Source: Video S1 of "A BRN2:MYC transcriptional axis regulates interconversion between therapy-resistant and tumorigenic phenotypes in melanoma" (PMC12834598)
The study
The authors put a fluorescent reporter of BRN2 (POU3F2) promoter activity into human melanoma cell lines, and ask how cells with high and low reporter signal differ and how the signal behaves over time.

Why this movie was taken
To follow single cells and their descendants in ordinary culture, without drug. The cells are most likely 624-mel human melanoma cells, from a culture with mixed reporter levels. Grey is label-free quantitative phase (ptychography), where brightness reflects cell dry mass. Red is mCherry with a nuclear localization signal, driven by the BRN2 promoter. Single panel. The paper says frames were taken every 30 min for 2 days, but the file has 289 frames, so the true interval is uncertain; no clock is printed. The white bar is unlabelled; the matching figure stills use 200 µm.

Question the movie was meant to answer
How does each cell's reporter signal behave over time and across divisions, and how do daughters compare with their parent?

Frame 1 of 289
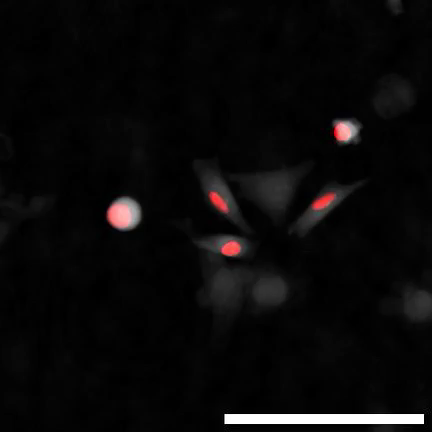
These are human melanoma cells growing sparsely without drug, each reporting how actively it uses the promoter of BRN2, a transcription factor linked in other melanoma work to invasive, less differentiated states. Promoter activity drives mCherry, which the localization signal concentrates in the nucleus. Because mCherry is usually stable, its level reflects accumulated synthesis minus loss and dilution by growth, so it should lag behind promoter changes. At mitosis the nuclear envelope breaks down, the reporter spreads through the cell, and each daughter inherits a share. Daughters may therefore resemble their parent at first simply through inherited protein; later similarity or divergence says more about ongoing promoter activity.

The population is already mixed. Three spread, elongated cells have strongly labelled nuclei, while a triangular neighbour of similar spread form shows no detectable reporter, so adhesion and spindly shape alone do not mark the high state. Several fainter, blurred bodies also lack signal and may be out of focus or poorly attached. Two positive cells are compact with high phase signal: one is large and smoothly round, perhaps entering mitosis or only loosely attached; the other is small with a knobbly outline, perhaps stressed, dying or newly divided. One frame cannot decide.

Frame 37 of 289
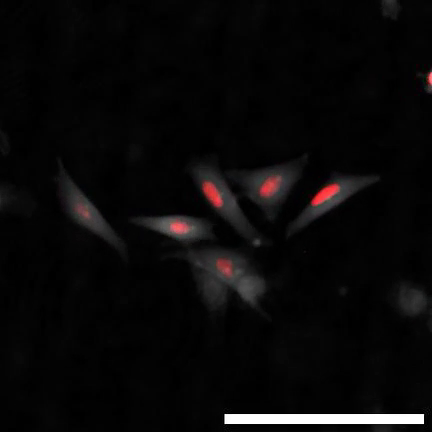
The large round cell was in mitosis: two frames later it has cleaved into two touching spheres, which then spread with clearly labelled nuclei, so this sister pair comes from a reporter-rich parent.

Two spread cells then build reporter without dividing, so the low state is not fixed. The triangular cell, blank at first, shows a dim nucleus from frame 3 and a clearly labelled one now. The bright cell of the lower cluster instead falls and recovers: as it flattens into a broad cell over frames 2–5, its nuclear signal drops more than tenfold, then climbs back to about half its starting level. That fall is far too fast for promoter shutdown if mCherry is stable; thinning or focus probably hides signal. The slower rises fit BRN2-promoter activity outpacing loss, though sharper focus could contribute.

Both cells of the sister pair later elongate. The outer one dims sharply as it flattens late on, which calls for the same caution. The knobbly cell stays rounded and labelled as it drifts out of view, making recent division less likely.

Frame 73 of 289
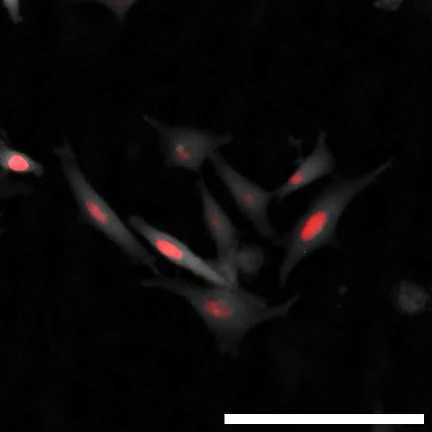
Two labelled cells divide, one after the other. The elongated central cell loses nuclear signal gradually while still spread, over some 25 frames, which fits thinning, dilution or reduced synthesis. It then rounds into a sphere filled with reporter, as expected once the nuclear envelope opens, and two frames later it is a pair of touching spheres. As these spread, its triangular neighbour rounds and divides. Its daughters first hold reporter in thin facing bars, as expected for telophase nuclei seen edge-on, then look nearly blank for a frame before nuclear signal returns. The upper and lower-left cells are the first sister pair, the other two the second.

All four nuclei are dimmer than their parents' were earlier. Partitioning alone should halve total reporter but hardly alter its concentration, so incomplete nuclear re-import, flattening or reduced synthesis probably contributes. In the second pair, the more compact cell is brighter, which thickness could explain.

Division is not needed for change: the inner cell of the earlier pair brightens modestly without dividing. Its outer partner recovers within a few frames, then fluctuates, arguing against lasting promoter shutdown there. The large cell beyond the triangular one stays high as it spreads.

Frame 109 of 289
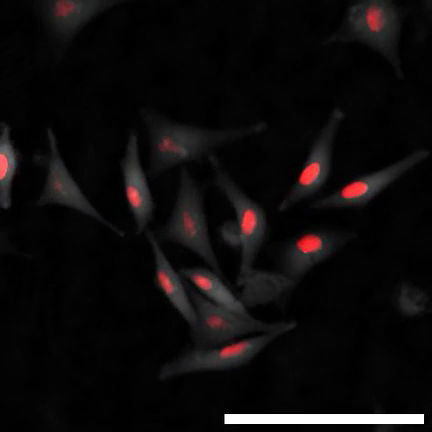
A wave of four divisions raises the cluster from eight cells to twelve. The large, strongly labelled cell rounds and becomes two touching spheres filled with reporter, while the dim nucleus of the broad lower cell disperses and the cell becomes a brilliant sphere, too abruptly for new synthesis; rounding thickens the cell and probably raises its projected signal. The inner of the two elongated cells also disperses its nuclear reporter within one frame before rounding, and its outer partner follows. Each cleaves into two.

The large cell's daughters dip as they spread, one for longer, then both become bright. The lower cell's daughters separate: the outer keeps a visible nucleus and brightens, while the inner fades almost to blank within three frames and returns only dimly. The inner elongated cell's daughters lose visible nuclei for a frame, then both recover. Those of the dimmer outer cell part, the outermost fading to a trace and its sister staying labelled. Among the four earlier daughters, one sister pair brightens strongly while the other remains dim and patchy, so sisters share a trajectory in some families only. Nuclear re-import may explain early recovery; the continued rise probably needs ongoing promoter activity.

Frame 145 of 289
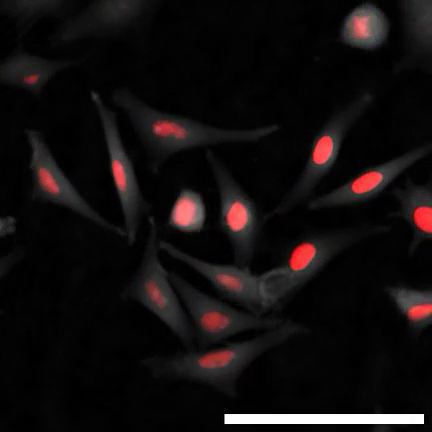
Most cells of the cluster spend this interval in interphase, and their reporter levels partly converge without division. The outermost cell, nearly blank before, accumulates nuclear reporter steadily, and the upper triangular cell follows, mostly late. Continuing promoter activity outpacing loss is the likely cause. In the lower group, the dim middle cell rises modestly, while the two narrow cells beside it dim, one early and one late, each as it spreads. Thinning could explain part of those falls. The bright cells beyond them stay high, so high signal can persist within a cell.

Beyond the cluster, a brilliant round cell divides near the edge; its daughters have labelled nuclei at first, then fade almost to blank as they flatten.

Two more cells then round up, probably entering mitosis; neither has cleaved. The central one was flat and dim just before, yet becomes intense, again too fast for synthesis, so flat cells may hold more reporter than they appear to. In the one near the upper edge, reporter still forms a central block with clear cytoplasm around it, so nuclear contents have probably not fully dispersed.

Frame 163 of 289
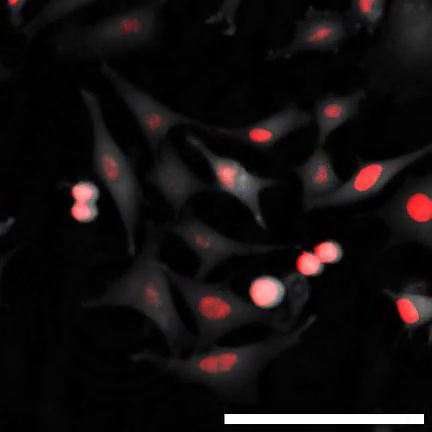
A second burst of division runs through the cluster, and sister cells now give clearer evidence about inheritance. The central rounded cell leaves two flat daughters, one faint and the other almost blank, so its brilliant mitotic signal was brief. This supports the earlier view that rounding exaggerates projected reporter.

The upper triangular cell then rounds and divides, and its daughters differ as soon as they spread: the inner one quickly becomes bright, the outer one dims. The outer one catches up over the next few frames, then falls again while its sister stays high. A gap that closes and reopens cannot come from unequal partitioning alone; shape, nuclear re-import or promoter activity must contribute.

Late on, a strongly labelled elongated cell gives two much dimmer daughters, so high signal is not immediately retained after division. Two more cells become touching sphere pairs with roughly matched reporter, suggesting near-equal inheritance, while the inner narrow cell of the lower group, moderately labelled just before, rounds into a bright sphere. Without dividing, the bright central cell spreads and dims, then contracts and thickens, perhaps preparing for mitosis.

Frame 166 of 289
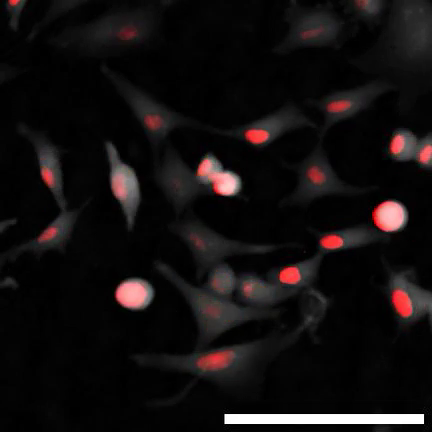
The division burst continues, and sister cells rapidly recover nuclear reporter after mitosis. The bright central cell rounds and then cleaves, confirming that its earlier contraction led into mitosis. The highly labelled elongated cell also rounds, and two round daughters then occupy its place. Their reporter is already concentrated in discrete nuclei with pale cytoplasm, so re-import after nuclear envelope reassembly probably precedes spreading.

In the bright pair near the lower group, one daughter is briefly dim and patchy as it spreads, then matches its sister a frame later. Such early sister differences can therefore reflect unsynchronised re-import or shape change rather than promoter divergence. By contrast, the sphere from the inner narrow cell divides into two daughters that both fade as they flatten, ending dimmer than the spread parent, so a return to the parent's level is not guaranteed.

The dim lower-left triangular cell becomes a brilliant sphere within one frame, again favouring thickness over new synthesis. Beside it, the middle cell's strong nucleus fades abruptly while the cell is still spread, as expected if its nuclear envelope is opening. The large, bright-nucleus cell also rounds, while the narrow cell near the left pair thickens, perhaps approaching mitosis.

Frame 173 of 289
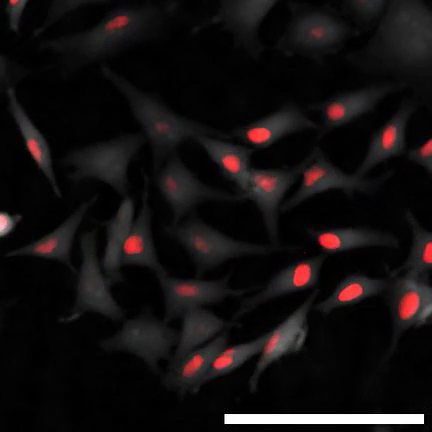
The division burst finishes, and the daughters begin to settle into different reporter levels, some close to the parent's and others far below it. The large bright cell's rounded form cleaves, and both daughters regain strong nuclear signal as they spread; the long cell at the cluster's lower edge rounds and leaves two bright daughters. By contrast, the narrow cell that was thickening rounds and divides, confirming it was entering mitosis, but its daughters fade almost to nothing on flattening. The lower-left sphere's daughters briefly show moderate nuclei, then also become nearly blank.

In the lower group, the middle cell whose nucleus had just faded becomes a brilliant sphere and divides, supporting envelope opening rather than promoter shutdown. Its daughters start similarly bright; one stays strong and the other becomes the moderately labelled elongated neighbour. The inner narrow cell's daughters, nearly blank at first, both regain nuclei; one then fades again and the other keeps its label. The central pair also separates modestly, one nucleus compact and bright, the other dimmer and patchy. Roughly equal inheritance followed by differences in thickness, nuclear re-import or synthesis could produce these gaps; only their persistence would favour promoter divergence.

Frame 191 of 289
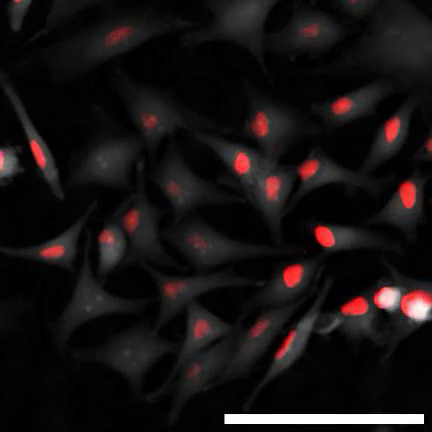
Most cells are back in interphase, and as they flatten and resume growth their reporter levels are redistributed again. In the adjacent central pair, the dim, patchy nucleus becomes more compact and nearly matches its neighbour, so that gap did not persist and gives little support for promoter divergence. The two bright daughters of the long lower-edge cell both dim as they spread, one to a patchy trace and the other to a moderate level, so they had not yet settled when I called them bright.

Between them, a nearly blank cell accumulates clear nuclear reporter over several frames while staying spread, which probably reflects renewed promoter activity. The flat cells at lower left remain blank, and two bright central cells remain bright, so both extremes can last.

Shape still confounds the signal: a bright cell fades while flattened, then recovers as it contracts. Beside it, intensely labelled cells round up; this may be mitosis or loose attachment, as cleavage is not resolved.

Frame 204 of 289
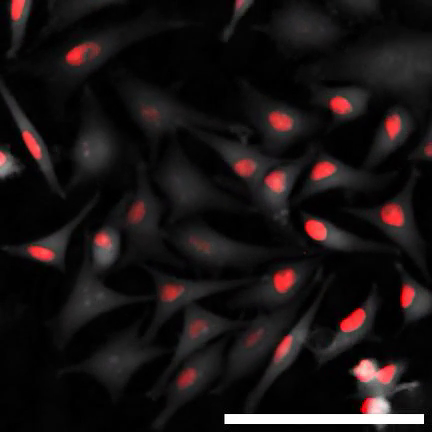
Outside the rounded group, most cells remain in interphase, and their reporter levels move in opposite directions without division. The long cell beyond the upper-left cluster strengthens steadily while staying flat, as does the dim lowest cell, which favours BRN2-promoter activity outpacing loss. By contrast, the flat mid-cluster cell with a weak nucleus fades to nearly blank; dilution, turnover or thinning could all contribute. The central pair dims and then partly recovers, so that fall is not a lasting switch. The flat lower-left cells stay blank and several bright cells stay bright.

The intensely labelled round cells gather into a dense mass, then resolve into four small cells with compact nuclei. At least one division is likely, though arrivals from outside the view could add to the count. One cell spreads promptly and keeps strong nuclear signal; the others remain thick and knobbly while shifting position, suggesting weak attachment, so their brightness cannot yet be read as high promoter activity.

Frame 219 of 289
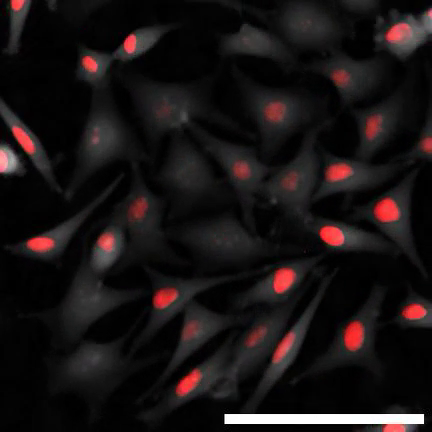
Two cells pass through mitosis while reporter falls across much of the upper and central cluster. The long upper-left cell, flat but strongly labelled, contracts into a reporter-filled body and cleaves into two small cells with compact, bright nuclei, so both daughters start high. At the upper right, a very broad cell that looked blank gains nuclear signal over several frames, in two places, one bright and one faint; it is probably binucleate or polyploid, because both nuclei then give way to a single intense sphere about one and a half times as wide as the cluster's other mitotic spheres. That sphere divides across the edge of view, and the daughter left in sight blebs as it respreads with a bright nucleus.

Elsewhere, three upper-right cells dim as they broaden, which fits thinning plus dilution or reduced synthesis. In the central pair, the lower cell fades steadily to a patchy trace, so I was too quick to dismiss its earlier dip as temporary. Two lower cells brighten without dividing, so the decline is not uniform. The rounded lower-right cells drift out of view unresolved.

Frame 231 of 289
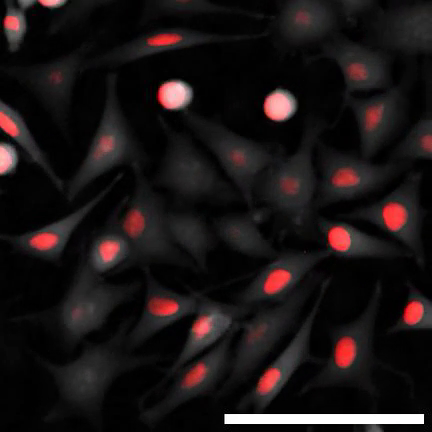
Mitosis again briefly lights up cells that hold little visible reporter. The flat, nearly blank mid-cluster cell pulls in to a brilliant sphere, leaving a short retraction tail, then divides into two daughters that are almost blank as soon as they respread. The parent's low appearance therefore returns after division. A rise and fall this abrupt fits thickness far better than promoter activity, though background signal from the thick body may add to it. Two upper-central cells then round in turn; one had gained nuclear signal over several frames beforehand. Neither has cleaved.

The bright upper-left daughters separate sharply: the outer one spreads and dims to a trace, while its sister elongates and stays strong, so their similar start did not predict their later levels. At the upper right, the knobbly cell flattens and fades to near-blank, so its brightness was temporary.

Without dividing, the triangular cell below the upper-left pair brightens steadily, probably from renewed synthesis with some help from narrowing.

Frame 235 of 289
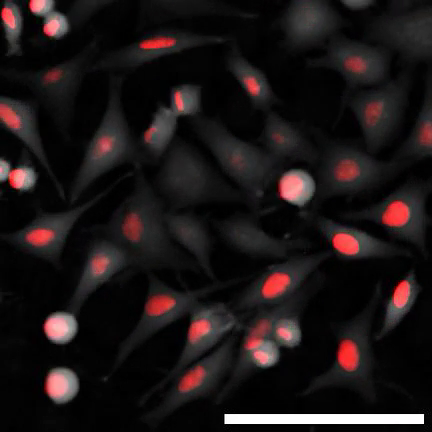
Another cluster of mitoses begins, and one cell shows why the reporter can vanish just before a cell brightens. The dim, broad cell right of centre pulls in, leaving a narrow retraction tail; its nuclear mCherry disperses into faint signal through the cell body, as expected at nuclear envelope breakdown, and one frame later it is an intense sphere. The two lower-left flat cells also round into bright spheres: one dimmed first, while the other had stayed nearly blank. Reporter hidden by flatness is likely, though background from the thick body may contribute.

Both upper-central spheres cleave. The right-hand daughters start similar, but the upper regains a bright, compact nucleus while the lower spreads and fades; re-import, thickness or synthesis could explain this. The left pair flattens within a frame, with narrow labelled nuclei. The strongly labelled lower-edge cell rounds and divides into two labelled daughters.

Reporter is displaced to the same side of every sphere, so this is a channel offset and not polarity of the dividing cells.

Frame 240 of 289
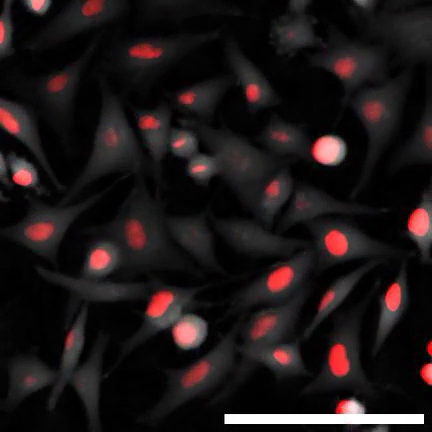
The mitotic cluster completes, and most daughters return toward their parent's flat-cell reporter level within a few frames. The two lower-left spheres cleave one after the other; three daughters become nearly blank and one narrow daughter keeps a weak nucleus, supporting thickness rather than a synthesis burst. The lower-edge and left upper-central pairs retain label, with broadly matched sisters. The sphere right of centre instead leaves a compact, moderately labelled daughter and a flatter, nearly blank one; shape still confounds that gap.

At the upper right, a broad cell's faint nucleus disperses, and the sphere it forms shows a reporter bar resembling a metaphase plate for two frames. Some reporter may therefore stay with chromosomes, despite the channel offset, although other spheres look filled. It probably divides, leaving a blebbing, almost blank cell.

The blank mid-cluster cell stays spherical for three frames, then cleaves. Two further labelled cells round up; one loses its sharp nuclear outline first. The triangular cell that had brightened now fades while spread, which could mean loss of reporter or an opening nuclear envelope before mitosis.

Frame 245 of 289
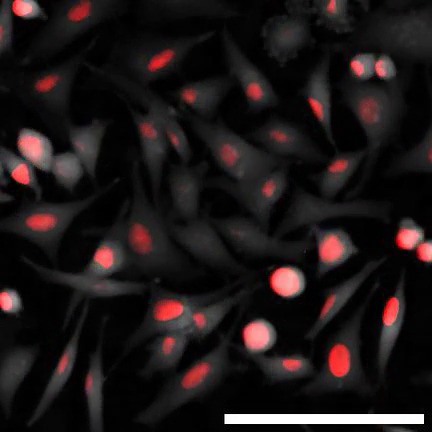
Division spreads through the cluster, and the triangular cell shows what its fade meant: it was heading into mitosis. Its nuclear signal disperses, it rounds within a frame and cleaves two frames later into nearly blank daughters. The upper-right cell follows the same order, its nucleus fading to faint diffuse signal as it retracts, but its daughters quickly show bright nuclei. Pre-mitotic dimming therefore probably reflects nuclear envelope breakdown, not promoter shutdown.

The sphere right of centre leaves unequal sisters, yet the dimmer one's nucleus strengthens within a few frames, favouring delayed re-import or shape change over divergence. The lower sphere's daughters also fade on flattening, then regain moderate nuclei. Of the mid-cluster pair, one keeps a weak nucleus and the other goes nearly blank. A broad, nearly blank central cell builds nuclear reporter without dividing, probably through continued import or synthesis.

Two lower cells, one bright and one dim, round simultaneously into similarly intense spheres; their neighbour contracts with a blurred nuclear edge, probably entering mitosis.

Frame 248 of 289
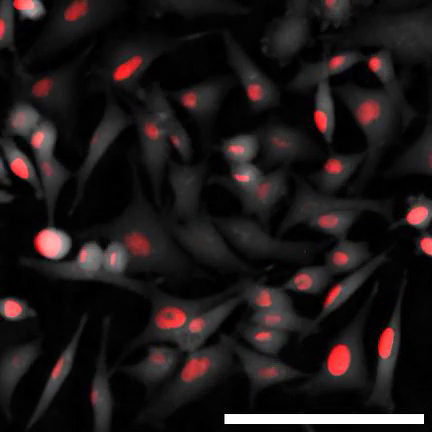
Several mitoses finish together, and reporter returns to nuclei within about a frame of cleavage. The contracting neighbour rounds up, confirming mitotic entry; it and the two lower spheres then cleave almost in step. All six daughters are first filled with reporter, then one frame later spread with discrete, moderately labelled nuclei. Sisters broadly match, and descendants of the bright and dim parents now look alike, though these levels have probably not settled.

The central cell and the left-hand rounded cell divide later. Their daughters are still thick, yet reporter is confined to narrow parallel bars in pale cytoplasm, as expected for flattened telophase nuclei seen edge-on and already re-importing. Because signal has left the body before these cells flatten, thickness alone does not explain the post-mitotic fall; re-import and display saturation probably contribute.

The far-left sphere leaves one dim and one brighter daughter. Nearby, a flat, strongly labelled cell rounds abruptly, probably entering mitosis.

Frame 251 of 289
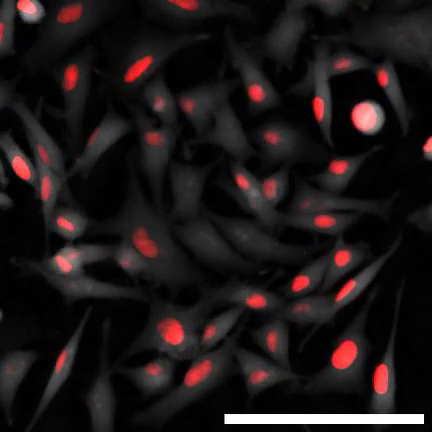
Mitosis and re-import now play out in sequence at the left. The highly labelled sphere cleaves into two reporter-filled daughters with closely matched signal, and a frame later the signal sits in compact nuclei. Both sisters inherit similar reporter and start high.

The two telophase pairs show how little that early brightness predicts. As the left pair flattens, one daughter loses visible nuclear reporter and the other keeps a trace; faint nuclei then return in both. Their condensed, edge-on nuclei probably looked brighter because signal was packed into a longer light path. In the central pair, the upper daughter becomes nearly blank while its sister keeps a clear nucleus. Flattening, uneven re-import or synthesis could explain this gap.

Among the six recent lower daughters, the neighbouring upper two stay bright, but one in the middle dims. A broad cell left of centre, beside the flattening pair, stays moderately labelled without dividing. The large, labelled upper-right cell rounds up, probably entering mitosis, and has not cleaved.

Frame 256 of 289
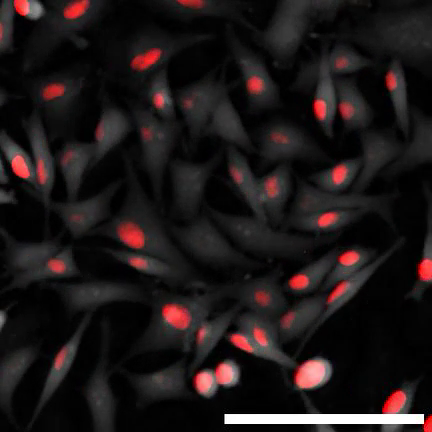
Two large, strongly labelled lower cells enter mitosis as reporter-high cells, while recently divided sisters elsewhere drift apart. The long lower cell keeps a bright nucleus until it rounds abruptly, stays spherical for two frames, then cleaves into touching daughters with closely matched reporter. The larger cell beside it rounds its nucleus, retracts and becomes a sphere, not yet cleaved.

The upper-right sphere divides, confirming mitosis. Its daughters show compact nuclei, then fade almost to blank on flattening; one rebuilds clear nuclear signal over the next few frames while the other stays nearly blank. Likewise, of the two left-hand daughters that started similarly high, the upper keeps only a trace and the lower a moderate nucleus. Thickness, delayed import or differing synthesis could explain both gaps, and only persistence would favour promoter divergence.

Among the lower daughters, the dimmed middle one partly recovers while a bright neighbour fades steadily. Another brightens within a frame as it narrows, probably through thickening.

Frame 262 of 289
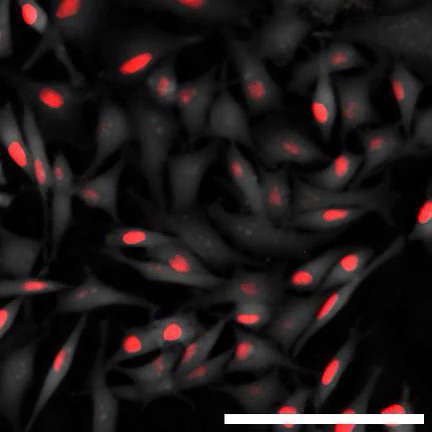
Three large, reporter-high cells divide, and all six daughters have clear nuclear reporter by the end, so high signal can pass through mitosis in these families. The lower-right sphere cleaves first, confirming mitosis, and its daughters keep strong nuclei, one already elongated. The two large spread cells further left round almost together. The lower one cleaves earlier and leaves two bright nuclei in pale cytoplasm. The upper stays spherical longer, and its daughters differ briefly: one flattens first and looks dim while its sister is still round and bright. A frame later the dim nucleus has strengthened, favouring delayed re-import or shape change over promoter divergence.

The touching daughters of the long lower cell show that a high parent does not guarantee high daughters. Both fall to moderate nuclear signal within a frame as they flatten, then one probably fades to a trace while the other stays moderate. A recently divided lower neighbour keeps fading to near-blank after spreading, so thinning alone is a weaker explanation there; dilution or reduced synthesis may contribute.

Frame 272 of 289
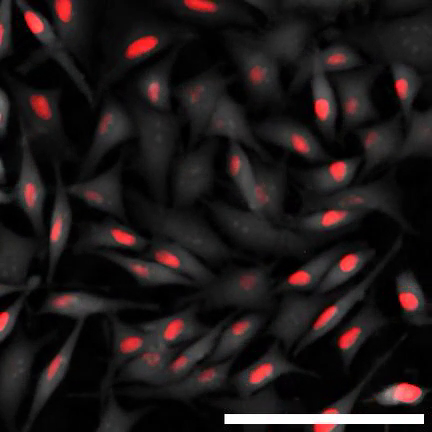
Most cells are now in interphase, and reporter rebuilds in many flat cells with no cleavage visible. A lower-cluster cell with a moderate, patchy nucleus becomes strongly labelled over several frames while staying spread, and an oval cell right of centre follows a similar course. Faint or nearly blank cells at upper left, centre and right also gain visible nuclei. Completed import may help the recently divided cells, but in longer-settled cells continuing BRN2-promoter activity outpacing loss is more likely.

The trend is not uniform. The adjacent bright pair at lower right stays high, while the dim cell beside it loses its last visible trace. A bright, compact lower-central cell falls to moderate signal as it elongates, so its earlier level partly reflected thickness. The lower-right spindle dims as it broadens, then recovers within a few frames, too briefly to indicate promoter shutdown.

Near the edge, a reporter-high cell crawls downward, switching between compact and spindle forms yet remaining strongly labelled.

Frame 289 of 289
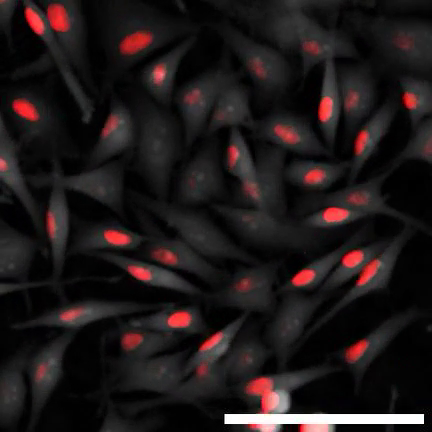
The cluster ends in interphase, with reporter still moving both ways and no resolved cleavage. The weakly labelled cell at the right gains a strong nucleus over several frames while narrowing into a spindle; synthesis and added thickness could both contribute. The triangular cell at the left fades to nearly blank while staying spread, which fits dilution or reduced promoter activity better than flattening. Two touching cells left of centre exchange ranks: the upper becomes dim and patchy as the lower brightens. Several lower-cluster cells also fade.

The extremes are steadier: the bright lower-right pair and the large upper-left cells stay high. Their spindle neighbour shifts its nucleus along the cell without losing signal.

A lower-right cell briefly contracts, then respreads with one bright nucleus, so contraction alone does not establish mitosis. Intensely labelled round cells at the lower edge remain unresolved. Overall, reporter state often persists, but neither division nor parentage fixes it.

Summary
These melanoma cells grow from a sparse group into a crowded cluster while BRN2-promoter reporter rises and falls in individual cells. Nuclear mCherry reflects synthesis minus loss and dilution, but cell thickness and nuclear import also alter its apparent brightness. Early on (frames 1–37), a labelled round cell cleaves, a blank triangular cell becomes labelled without dividing, and a bright cell dims as it flattens, then partly recovers. Division waves follow around frames 66–90, 145–170 and 225–261. Mitotic cells round within about a frame, often disperse nuclear reporter first, and usually stay spherical for two or three frames. Their daughters regain nuclear signal around cleavage or respreading, then brighten, fade or stay steady. Between waves and at the end (262–289), flat interphase cells also move both ways without visible cleavage. By frame 289, high, moderate and nearly blank cells coexist. Twelve cells followed from one division to the next take 73–95 frames. Frame intervals are uncertain: that would be about 12–16 h at 10 min per frame but 36–48 h at 30 min, so I give no hours.

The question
The movie answers this partly. Reporter state is changeable but often persistent. Cells gain signal without division (frames 1–37, 109–145, 262–272) and lose it while spread (204–219, 272–289), whereas some stay high or nearly blank for long periods. Sisters usually start alike, and some families keep their parent's level: high in frames 256–262, nearly blank in 219–231. Others do not. The first labelled round cell gives a brighter and a dimmer daughter by frame 37, and the dimmer one's line includes two nearly blank granddaughters by frame 173. A bright parent leaves dimmer daughters by frame 163, and similarly bright sisters separate in 219–231. Gaps can close within frames (163–166, 240–245) or close and reopen (150–163). Shape changes, saturation, crowding and cells crossing the view's edge prevent reliable measurement of promoter activity or inheritance.

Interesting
1. Divisions cluster in waves, and relatives divide close together: in the second wave, six sister pairs divide 2–5 frames apart, averaging about 3 against about 8 if the same times are paired at random. Six pairs are too few to be sure (chance about 7%). Inherited cycle timing is likely; in colon cancer cells, sister correlations did not come from proximity (PMC6299096). Test by tracking many complete lineages and comparing sisters with unrelated neighbours.

2. Nearly blank flat cells can become brilliant spheres and then blank daughters (frames 219–231, 235–240). In the mid-cluster cell, summed displayed reporter rises about 16-fold in one frame; the companion recording of the same kind shows this even in a cell with no visible nucleus beforehand. Thickness alone should not change a summed signal so much, so a display cut-off that hides thinly spread signal probably contributes, with background from the thick body also possible. Confocal volume measurements of total mCherry from raw data, alongside a constitutive nuclear fluorophore and reporter-free cells, would separate these. If confirmed, tracking by apparent brightness could misclassify flat cells.

3. Reporter forms a bar in one apparently metaphase cell (frames 236–237) and narrow bars in freshly divided daughters (frames 71, 248). The first may mean chromosome association, the second rapid re-import into condensed nuclei. I am moderately confident of re-import, less so of association. Image with a histone marker and nuclear-envelope marker after correcting channel offset, and test mCherry-NLS driven by an unrelated promoter.

